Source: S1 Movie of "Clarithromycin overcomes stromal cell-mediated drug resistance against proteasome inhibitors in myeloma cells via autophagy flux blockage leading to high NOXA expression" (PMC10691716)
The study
The authors grow human MM cell lines labelled with EGFP (RPMI8226/EGFP or IM-9/EGFP) directly on a layer of human bone marrow stromal cell lines (LP101 or AA101). They test how contact with stromal cells affects the response of MM cells to the proteasome inhibitors bortezomib and carfilzomib, with or without the antibiotic clarithromycin.

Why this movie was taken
The caption says only that it is confocal microscopy for monitoring the interaction between MM cells and stromal cells. It is a single-panel 3D rendering. Green is presumably EGFP, which marks the MM cells. The stromal cells are not described as fluorescently labelled. The grey horizontal plane is not explained; it may be a transmitted-light image. Axes are in µm: X and Y run 0 to 160, and Z is labelled to 40. There are 49 frames, with no clock; frame interval and duration are not given. The MM line, the stromal line and any drug treatment are not stated.

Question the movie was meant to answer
How do EGFP-labelled MM cells behave over the recording when cultured with stromal cells?

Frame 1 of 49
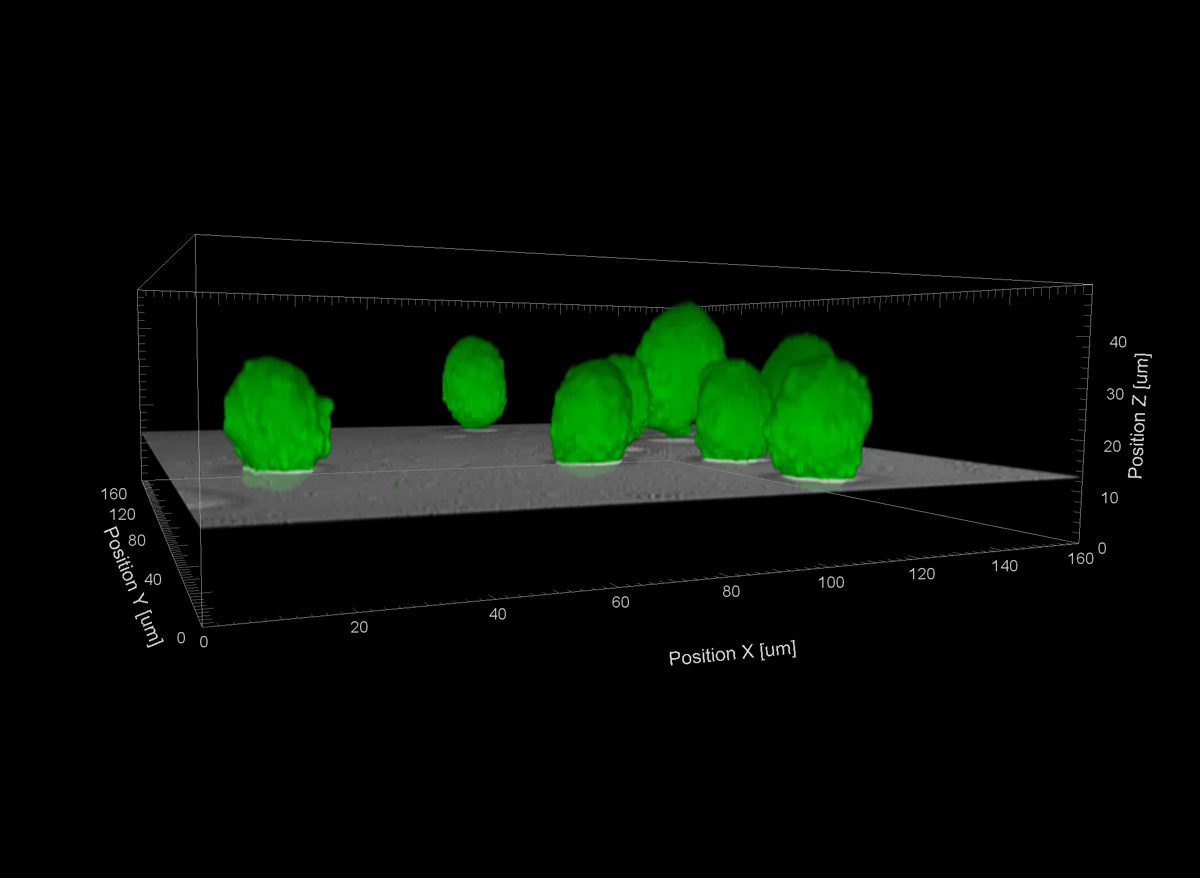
Multiple myeloma cells are malignant plasma cells that depend on their bone marrow niche. In other work, they hold onto stromal cells through integrins such as VLA-4 binding VCAM-1, and this contact, together with stromal IL-6 and other factors, supports survival and can blunt drug killing. Proteasome inhibitors exploit the heavy load of misfolded protein that comes with antibody secretion. This movie can show how the tumour cells move, change shape and hold their position in co-culture, but the drug condition is not stated.

At the start, about eight EGFP-bearing myeloma cells are rounded and mostly separate, with a looser cluster of neighbours, as expected for cells of lymphoid origin that do not spread like fibroblasts. Their filled, continuous EGFP signal suggests largely intact membranes, since soluble EGFP tends to leak from ruptured cells. One cell carries a small side bulge, which could be a bleb, a short protrusion or a small attached fragment. Its base also extends below the grey plane, so that plane is probably an optical slice and not the surface it rests on. The stromal cells are unlabelled and cannot be made out, so adhesion to them is not yet shown. The upright shapes may partly reflect confocal stretching along Z.

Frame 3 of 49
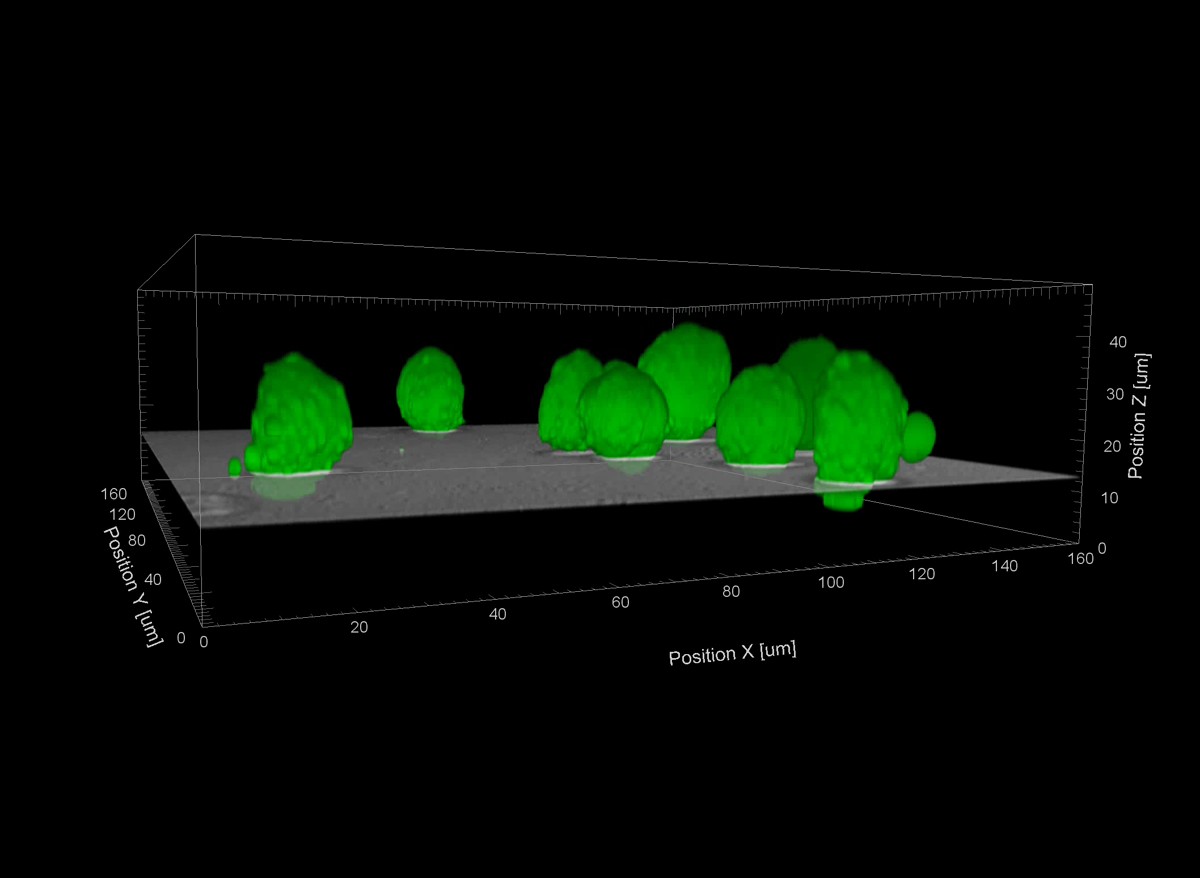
The myeloma cells are motile and are actively reshaping their surfaces, rather than sitting still. The isolated rear cell shifts one way while the two nearest the front shift the other, so stage drift alone cannot explain it. The central neighbours also rearrange, though their overlap makes individual identities uncertain. Crawling driven by actomyosin is likely, with weak, short-lived adhesions; passive jostling of loosely held cells remains possible.

The cell at the lone end loses its side bulge, turns angular with a raised shoulder, then shows knobs near its base, beside a small separate EGFP-bearing body. Such fast turnover fits contractile blebbing. The front cell of the cluster gains a small rounded neighbour and now shows a stub below the plane, which may be a downward protrusion or a base revealed as the cell moved. The small bodies could be shed blebs or apoptotic fragments, but the parent cells keep their bulk and EGFP, so death is not shown.

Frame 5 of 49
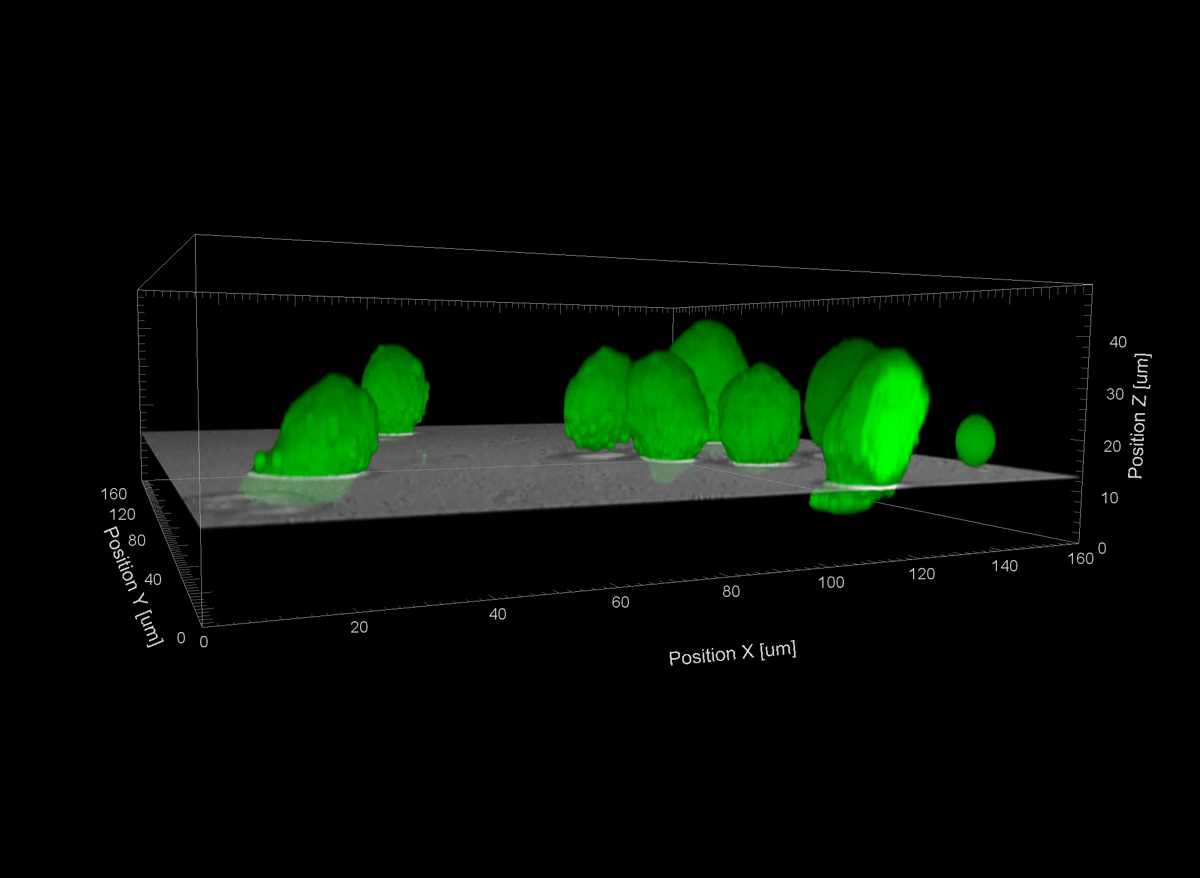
The myeloma cells are now polarising and shifting their footing, which strengthens the case for active amoeboid movement over passive jostling. The lone end cell first slumps into a low wedge, then regains height as its bulk moves toward the cluster, leaving a tapered, knobbed edge behind. This could be a uropod-like rear pulled along by actomyosin. The isolated rear cell moves the opposite way.

The front cell leans over while its stub below the plane broadens into a foot extending the other way, perhaps gripping or pushing under unseen stromal cells. Its bright flat face is probably where the imaged volume cuts through it, not an EGFP increase. One central cell now has a knobbed underside clear of the plane, so its base has probably lifted or rounded up.

The small EGFP-bearing body moves well away from the front cell, so any contact was brief. It may be a fragment or a small cell; its origin remains unseen.

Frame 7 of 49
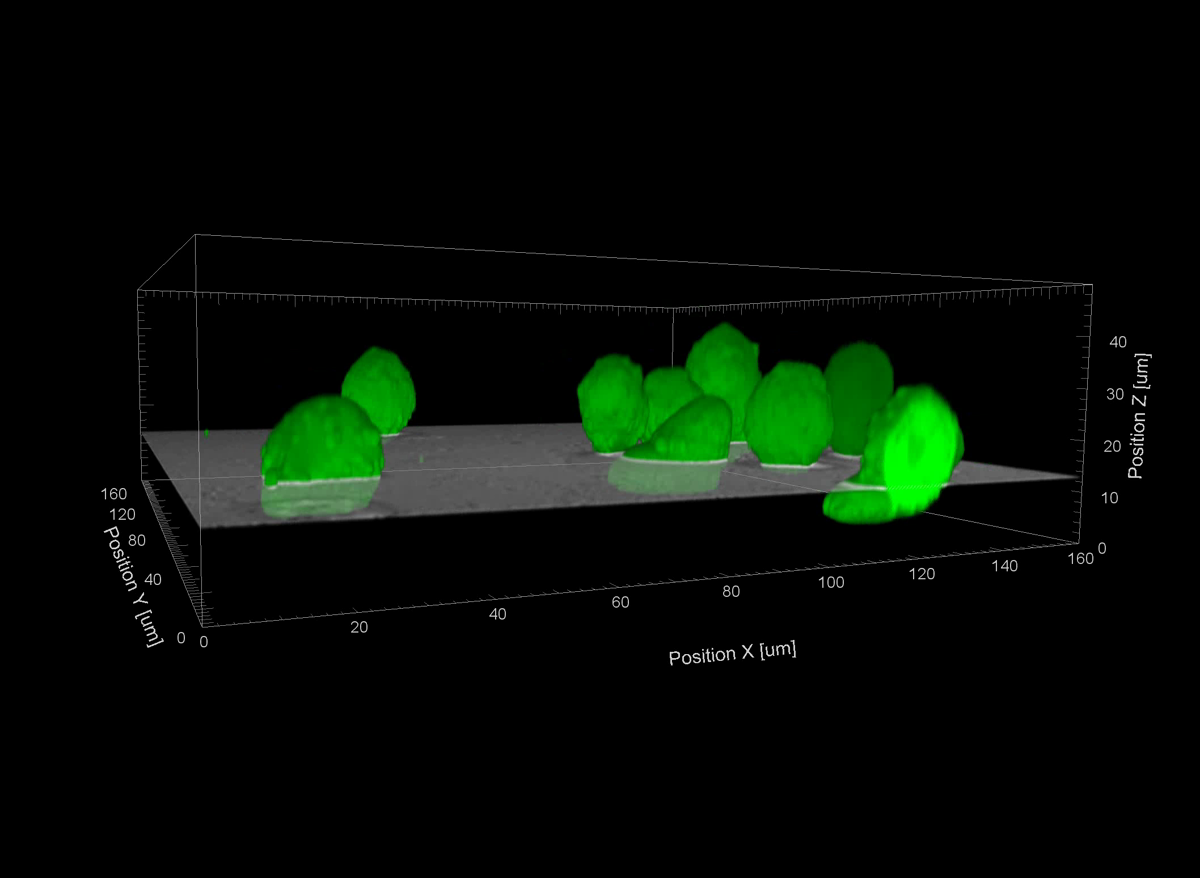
Some myeloma cells are changing from upright, rounded shapes to low, broad-based ones, which suggests stronger attachment or spreading and not just crawling. The clearest case is in the central group: the nearest cell, upright before, appears to collapse abruptly into a wedge with a thin leading or trailing edge, and its small patch below the plane widens into a broad base. This exposes another cell behind it, probably hidden earlier rather than newly divided, though the overlap leaves identities uncertain. The lone end cell also lowers into a dome.

The front cell sinks while keeping its foot, so the foot is more than a brief bleb. In other work, lymphoid cells wedge beneath stromal cells; that could explain these bases, but the stroma is unseen. A dim oval on this cell's cut face may be an EGFP-poor nucleus or vacuole. The neighbours stay rounded, so the response is not uniform. The small body disappears from view, perhaps behind the front cell; engulfment is not shown.

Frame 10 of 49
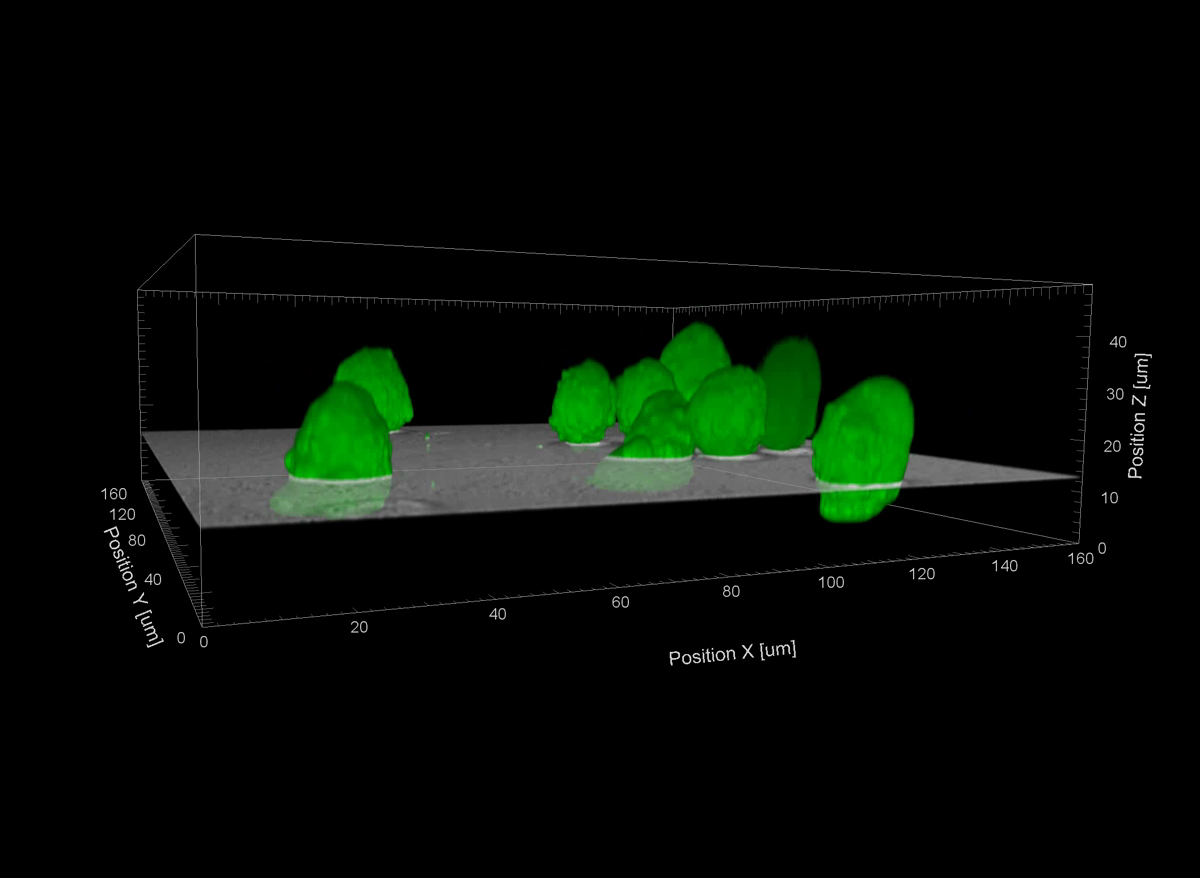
The front myeloma cell appears to crawl by extending a foot, holding it in place and then bringing its body forward. Over this interval the foot's leading edge stays nearly fixed while the cell body moves inward toward the cluster and settles over it. That fits a temporary adhesion with actomyosin contraction pulling up the rear, though whether it grips stroma or dish is unseen. The bright cut face disappears because the cell has moved fully inside the imaged volume, so this is not EGFP loss.

The lone end cell rises from a dome into a steep-sided cone and moves toward the cluster, while the cluster cells shift the opposite way by unequal amounts. Drift alone cannot explain this; mutual attraction remains a guess. The central wedge-shaped cell rounds up, flattens again and becomes lumpy, yet keeps its broad base below the plane. My earlier suggestion of stronger spreading therefore needs softening: these cells cycle between low and upright shapes, probably on renewable attachments.

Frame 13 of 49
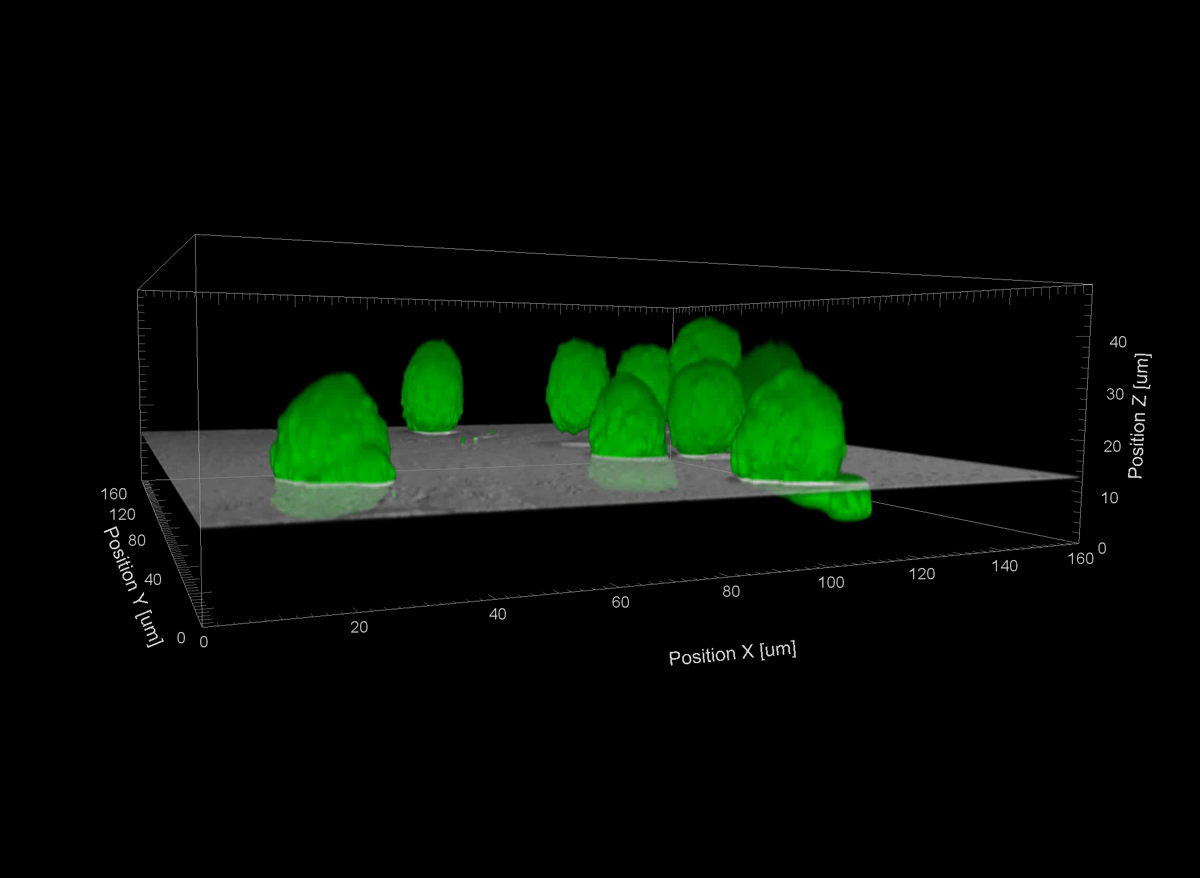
The front myeloma cell keeps crawling toward the cluster, and its foot has become a tail. Its body moves steadily inward by roughly a cell width while the far end of the foot, below the plane, lags behind, thins and then rounds into a lobe at the rear. I earlier described this foot as a forward grip; it now looks more like a uropod, the adhesive rear of many migrating lymphoid cells, probably still held by adhesion as actomyosin drives the body on. It now overlaps the cluster in view, but contact is not proven.

The isolated rear cell also moves toward the cluster, reversing its earlier course and changing from angular to a smooth upright oval. Such reversal fits wandering better than steady attraction.

The lone end cell stays put but broadens, then pushes out a rounded bulge near its base, probably a bleb-like protrusion. The central wedge cell becomes an upright dome again, supporting repeated shape cycling, while the cluster's outer cell now has its underside clear of the plane.

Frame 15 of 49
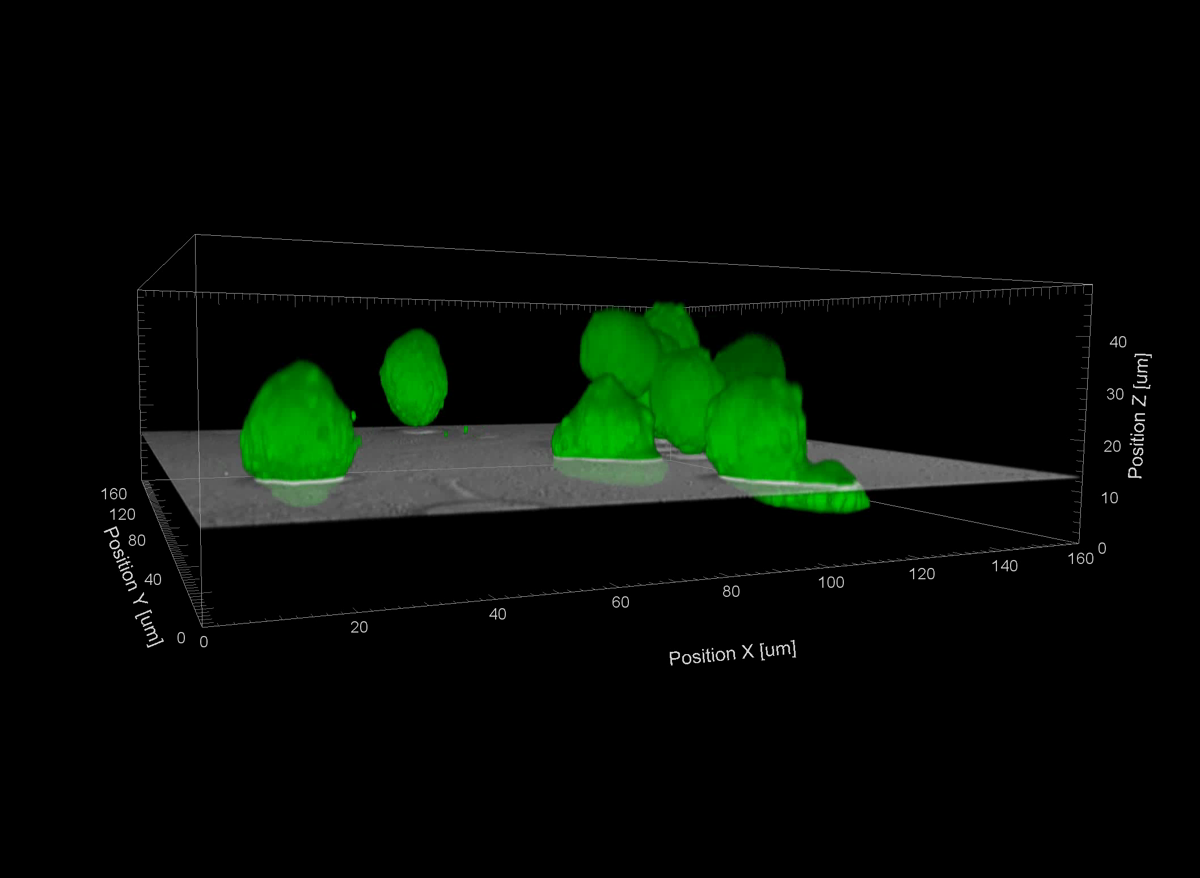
The myeloma cells keep renewing and releasing their attachments, each on its own schedule. The front cell's body moves farther inward while its tail tip stays put, so the tail stretches and refills into a thick lobe rising above the plane. This supports a lasting rear anchor, but refilling means cytoplasm can flow back into it; a second, overlapping cell is not excluded.

The central wedge cell slumps and spreads, then draws up into a cone, keeping a base wider than before. In contrast, the isolated rear cell lifts clear of the plane and tapers below, while the lone end cell reabsorbs its basal bulge and narrows its footing. A large rounded cell now stands high at the cluster's outer side, probably a rearranged neighbour.

Several cells shift away from the front cell together, so some drift is possible, but the lone cell's retreat further weakens mutual attraction. A curved outline now visible in the grey plane could be a stromal-cell margin.

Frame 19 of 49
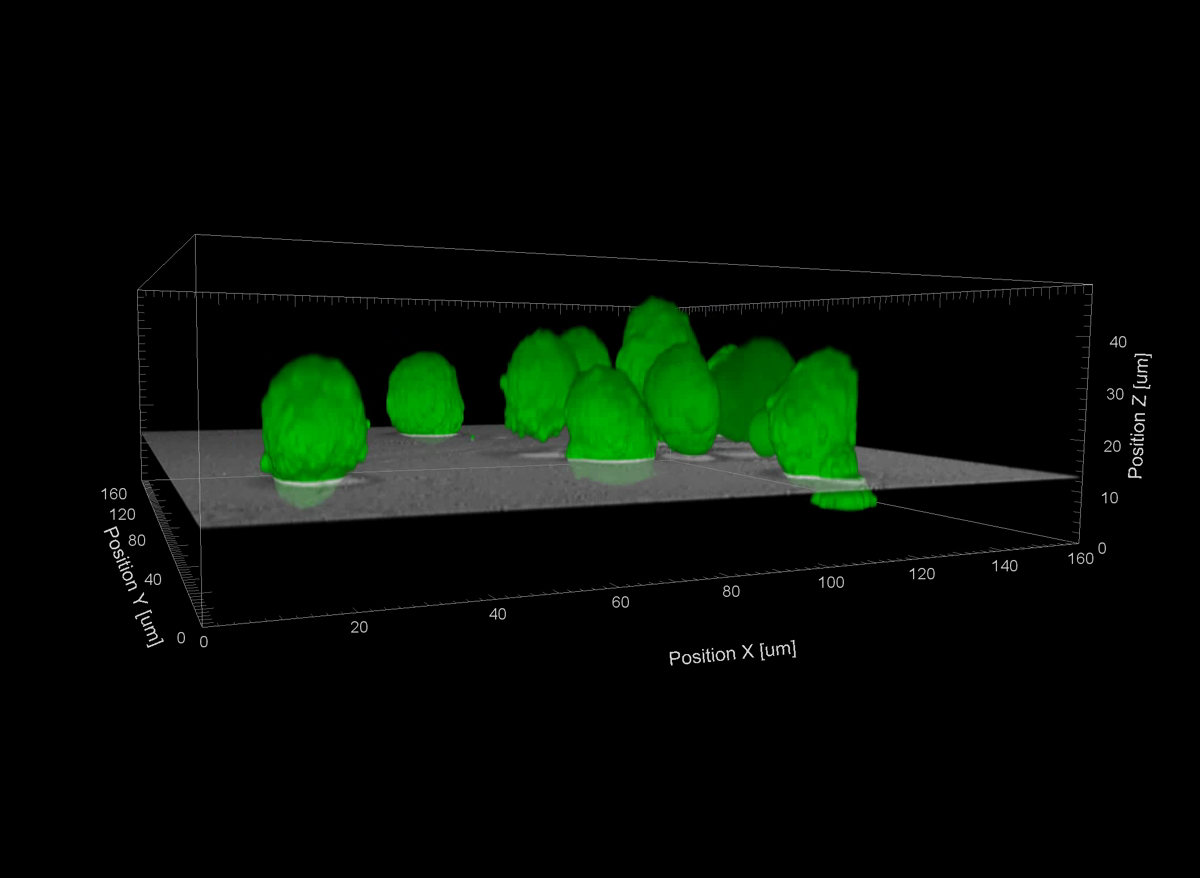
The myeloma cells are wandering with reversible attachments, and the front cell shows this best. Its body reverses, moving away from the cluster and back over its own foot, while the lobe above the plane is drawn in and the part below narrows. The foot's outer end barely shifts, so cytoplasm probably flows toward a persistent anchor. That corrects my reading of it as a simple uropod: it can serve as rear or front. The new flat side is probably the volume edge cutting the cell, so some retraction may be apparent.

The isolated rear cell keeps its position but sinks, then gains a broad flat base crossing the plane, consistent with renewed adhesion or passive settling. A cell at the cluster's outer side appears lower and farther out, probably the one that stood high before; its underside stays free and knobbed. The central cone rounds into a dome.

The curved outline in the grey plane has gone, so it is weak evidence for a stable stromal margin.

